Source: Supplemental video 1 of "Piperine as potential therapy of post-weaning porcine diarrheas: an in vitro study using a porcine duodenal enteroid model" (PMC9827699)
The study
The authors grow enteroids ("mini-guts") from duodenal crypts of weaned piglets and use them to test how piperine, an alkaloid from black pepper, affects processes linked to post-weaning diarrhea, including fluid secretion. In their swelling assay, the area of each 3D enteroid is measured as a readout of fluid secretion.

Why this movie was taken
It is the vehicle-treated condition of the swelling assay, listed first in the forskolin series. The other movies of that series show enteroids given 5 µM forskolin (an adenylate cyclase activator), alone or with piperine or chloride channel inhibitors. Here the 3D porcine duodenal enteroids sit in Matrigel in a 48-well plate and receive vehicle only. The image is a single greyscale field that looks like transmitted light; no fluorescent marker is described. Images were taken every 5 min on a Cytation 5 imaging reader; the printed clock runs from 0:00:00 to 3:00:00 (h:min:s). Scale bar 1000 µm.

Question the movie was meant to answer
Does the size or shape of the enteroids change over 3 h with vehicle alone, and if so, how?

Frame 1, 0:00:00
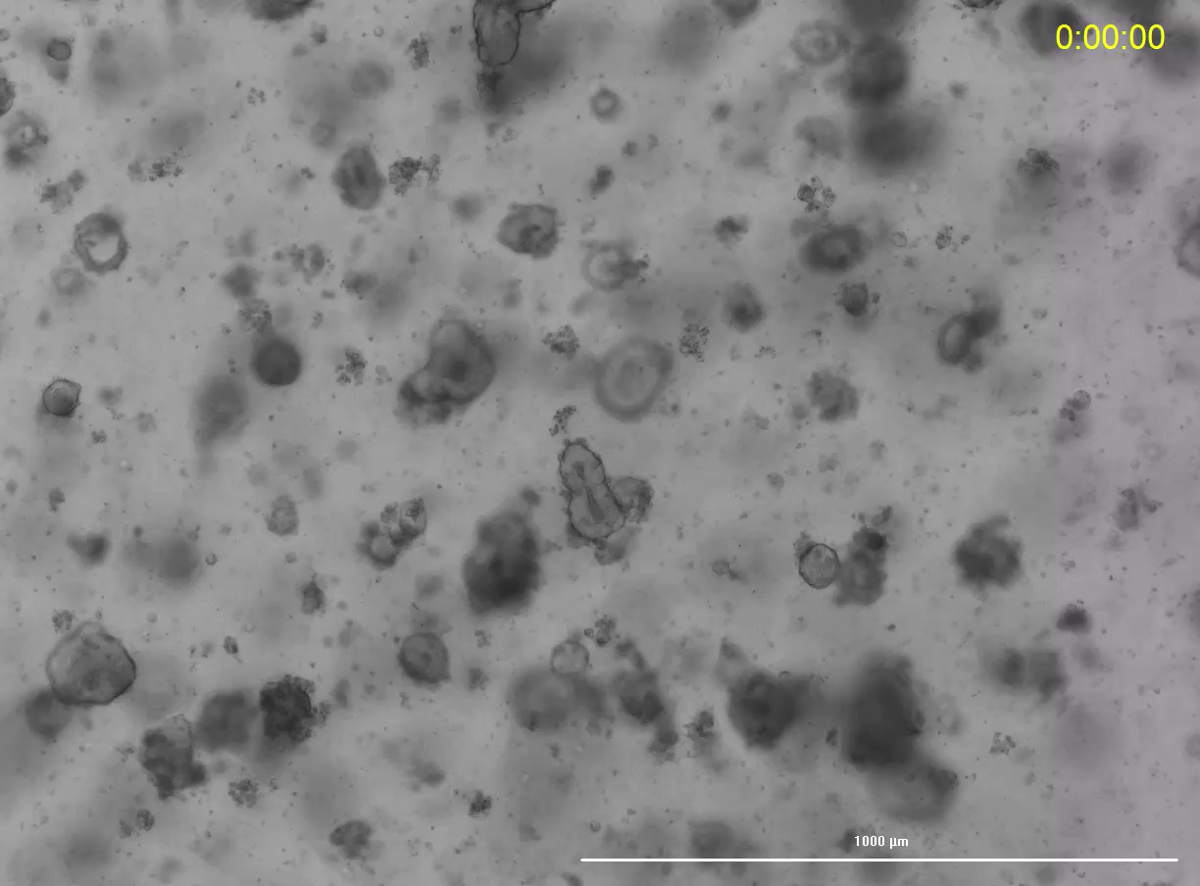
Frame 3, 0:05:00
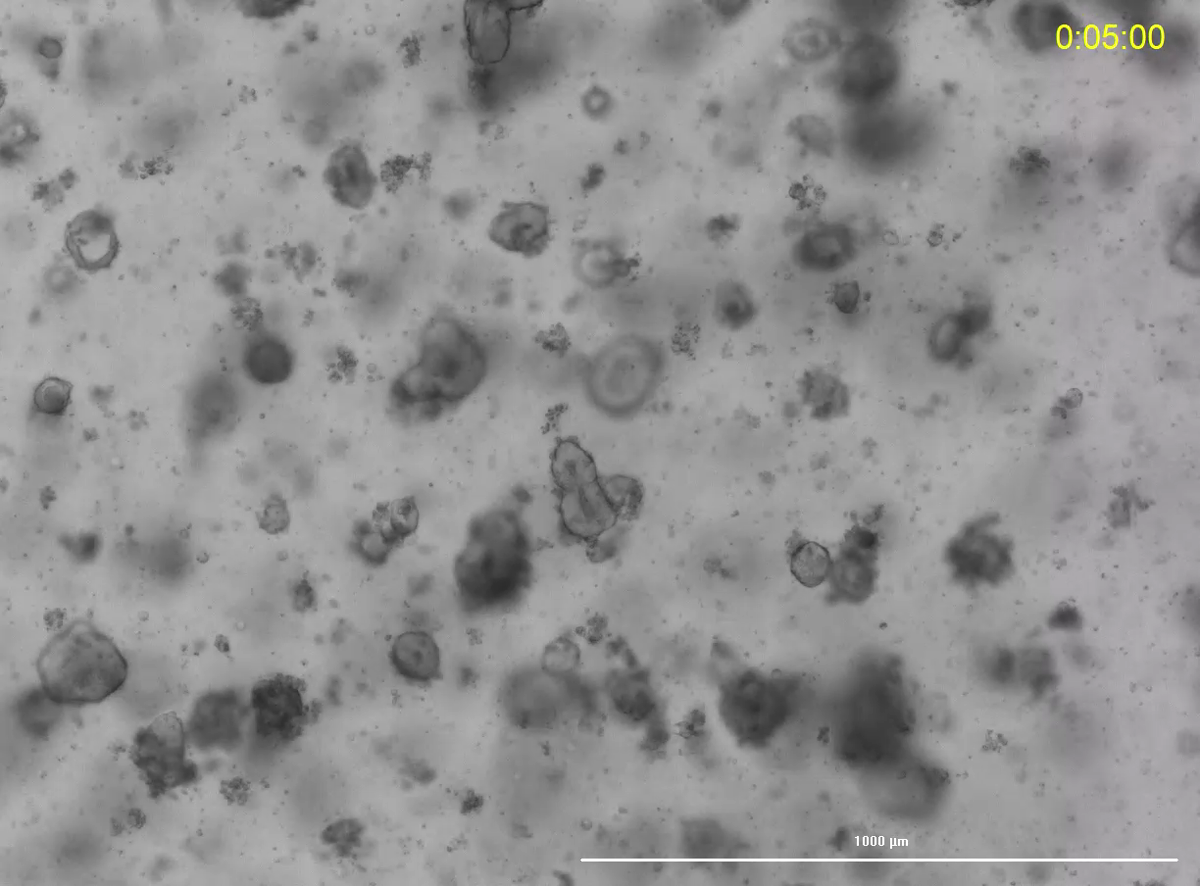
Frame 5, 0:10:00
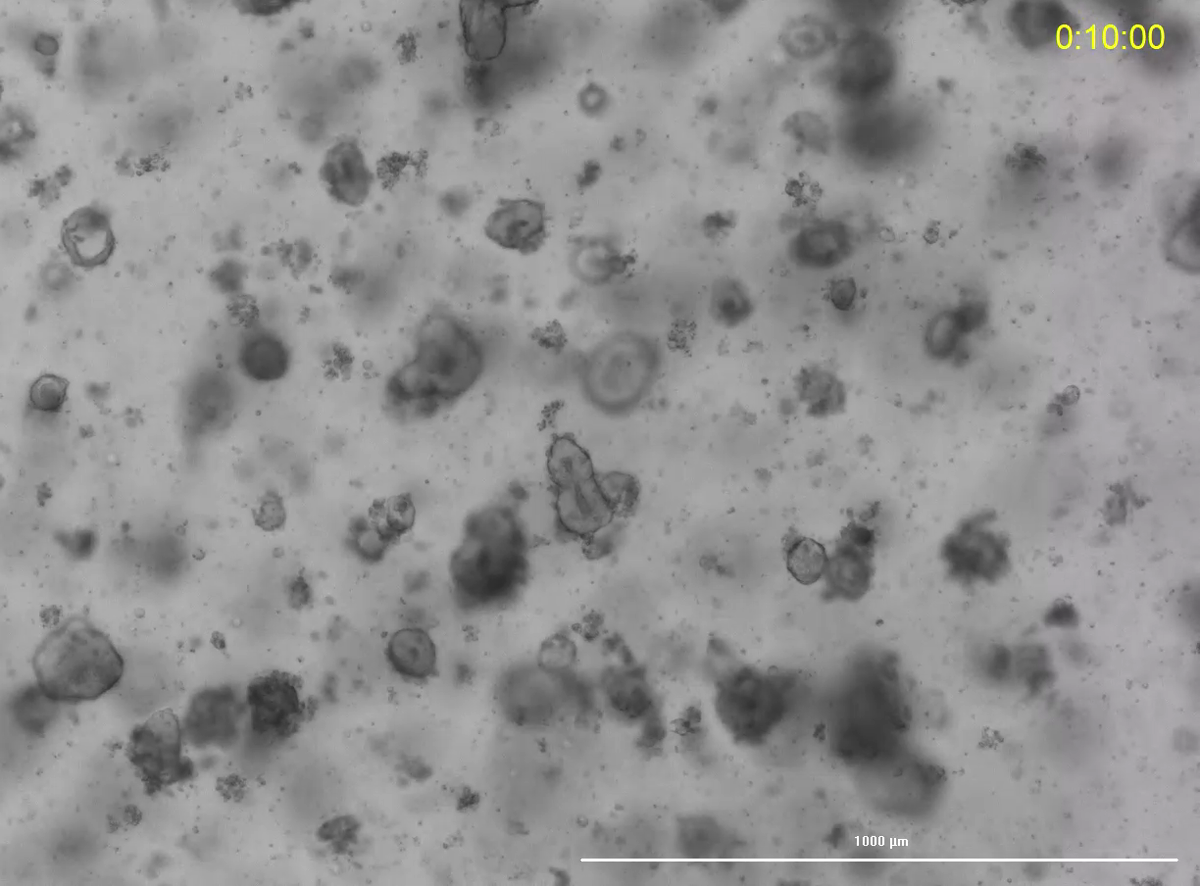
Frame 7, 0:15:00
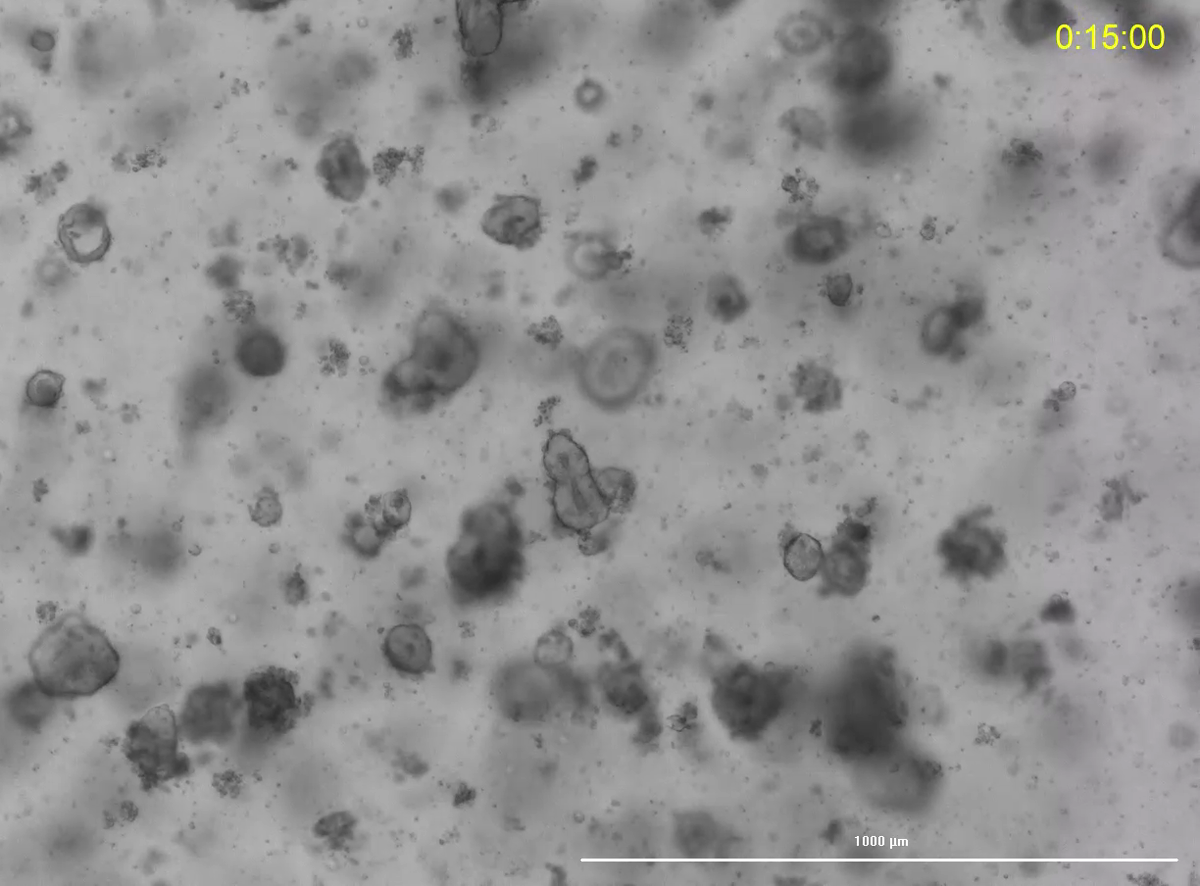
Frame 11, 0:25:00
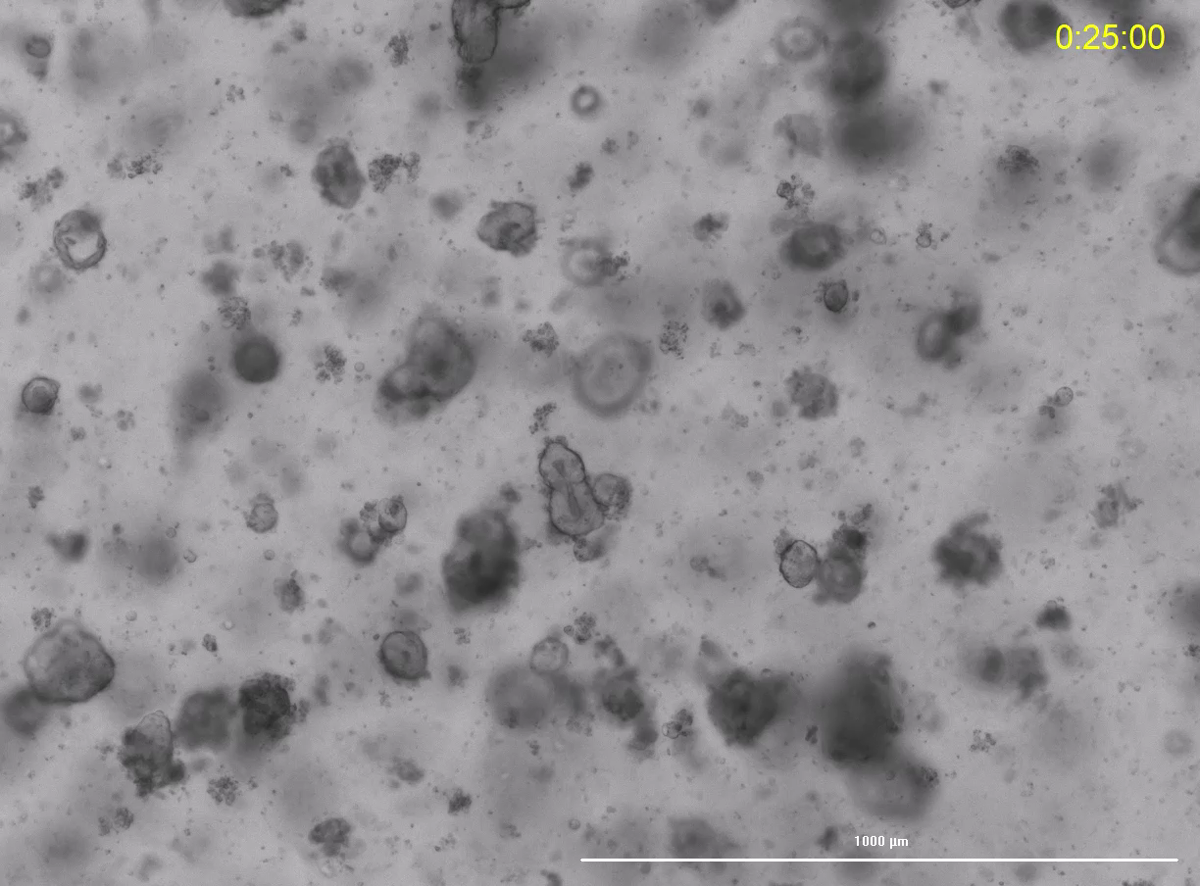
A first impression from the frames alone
One small sac widens almost linearly for three hours under vehicle while most neighbours rest. Seen (from the notes' measurements): diameter rises from about 50 µm at 0:00 to 57 at 1:15, 64 at 2:00 and 70 at 3:00, with no step or plateau, and the ring stays visible and pale-centred. Inference: a sphere whose radius grows at a constant rate gains volume in proportion to its surface. Here the radius gains about 10 µm in 3 h, or about 3.3 µm/h, which equals about 0.33 µL per cm² per h and nearly triples the volume. That pattern fits a constant net secretory flux per unit of epithelium, not a fixed volume per minute, so this sac may have standing basal chloride secretion that its neighbours lack. It could hold a different cell mix, such as more CFTR-rich crypt-like cells or less absorption. The rival explanations are serious. The ring is soft-focused and unusually plain, so it could be an object moving steadily in depth, or even a growing gas bubble or a droplet and not epithelium. It matters because area is the assay's secretion readout, and such an object would count as a spontaneous swelling.

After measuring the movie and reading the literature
One small sac slowly swells without the stimulus
In one vehicle movie of pig mini-guts, one small round object out of 146 surveyed nearly doubled its visible area over three hours; a change of focus explains this poorly, but the movie cannot show that it is epithelium or that it is pumping fluid.

What is missing comes first. Nothing here identifies the object as epithelium: no z-stack, stain or inhibitor on unstimulated enteroids exists in this set. Two measurements also speak against a simple swelling shell. Three of the four nearest particles did not move outward as a coplanar growing sphere would push them, although their depths are unknown. The apparent wall volume rises 2.2-fold, so the visible wall is blurred or is not a conserved cell layer.

What is seen: one small ring in the vehicle movie enlarges from 51 to 70 µm outer diameter in 3 h, 1.89-fold in area by a separate threshold measure. The first reader's numbers are right. The outer edge is flat for 20-25 min and slows a little at the end, so 'almost linear' is fair.

It is the exception. Of 18 other hand-picked objects, 17 stay within 4% and one left-edge sac reaches 10%. In a survey from 0:30 it is the only one of 146 objects to reach 1.2; the same survey finds 13 and 15 in forskolin and forskolin plus CFTRinh-172. The one other vehicle movie has no comparable ring among its two hits.

A change in depth explains it poorly: ring darkness is constant, edges do not blur, summed darkness rises 59% and debris sharpness is stable. Yet growth is off-centre and the centre brightens, so depth motion keeps about 0.12. Forskolin enteroids become similar pale rings, so slow fluid filling of a small cyst is my best inference (about 0.6). A droplet, bubble or swelling dead cluster remains possible.

The physiology is untested. Constant volume gain per minute is disfavoured, but constant area gain fits as well as constant radial growth for two of three measures. The figure of 0.33 µL per cm² per h follows arithmetically from the outer radius, but assumes a sphere and a wall that is not resolved. Chloride secretion, CFTR level and cell mix are guesses. Forskolin sacs expand mostly in 40-60 min (coarse), a different course.

The passages read, Figs 6 and 7 and Additional file 13 give only a vehicle mean near 1.0 and do not mention this object. The nearest opened paper, PMC8235647, shows agonist-driven swelling of porcine spheroids; heterogeneity and pre-swelling are described in human organoids (PMC10937908). What remains is the time course of one object. If counted, it would add about 9% to a ten-enteroid mean fold change (arithmetic inference).

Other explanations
1) Movement in depth of this object (about 0.12). For: soft ring, off-centre growth, changing centre brightness, weak debris push. Against: darkness constant and summed darkness rising, edges not blurring; global focus drift is further excluded by stable debris sharpness and by soft neighbours at 1.00-1.02. 2) Gas bubble or non-epithelial droplet (about 0.12). For: plain, round, wall unresolved, shell not conserved. Against: modest rim contrast (112 against 161) and a small dark nub attached early. Not excluded. 3) Dying or ballooning cell cluster swelling osmotically (about 0.12). For: small start, slow course, cell debris all around. Against: 50-70 µm is large for one cell (established knowledge). Not excluded. 4) Vehicle, temperature or osmotic shift as sole cause (about 0.03): 17 of 18 neighbours within 4%. 5) Stray forskolin (about 0.01): tracked forskolin sacs mostly expand within 40-60 min (coarse tracker with jumps) and neighbours here do not.

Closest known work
Nearest: PMC8235647 (opened in passages): porcine duodenal, jejunal and ileal spheroids swell with guanylin or enterotoxin, individually measured every 10 min for 2 h, reported as averages against unstimulated enteroids. Same species, tissue and assay; differs in that the passages read report no single unstimulated sac swelling (its Fig. 2 was not viewed). PMC10937908 (opened in passages): brightfield tracking of single human organoids, heterogeneous swelling, exclusion of outliers, and 'pre-swelling' during FIS measurements; differs in human CF tissue and modulators. Abstracts only: PMC7349680, lumen formation as a marker of baseline CFTR function in nasal organoids; PMC10572896, steady-state lumen area. Left as new: only the 3 h course of one object in a porcine vehicle well.

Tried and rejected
Depth-drift test by edge slope and integrated darkness: speaks against drift but edge sharpening is confounded by compression in early frames. Gel-displacement test: mostly against in-plane expansion (3 of 4 nearest particles), inconclusive because depths are unknown. Six-movie template survey: works in forskolin, but hits viewed outside it were a darkening blur, a faint ring and rearranging or irregular clumps. Left-edge sac: template scale up to 1.10, tracked radius 16 to 18 px with a late rise, a modest second case at best. Volume, area and radius laws: volume disfavoured, area and radius not separated. Forskolin sac tracking jumps between radii and is used only for the early rise. First crop missed the ring.

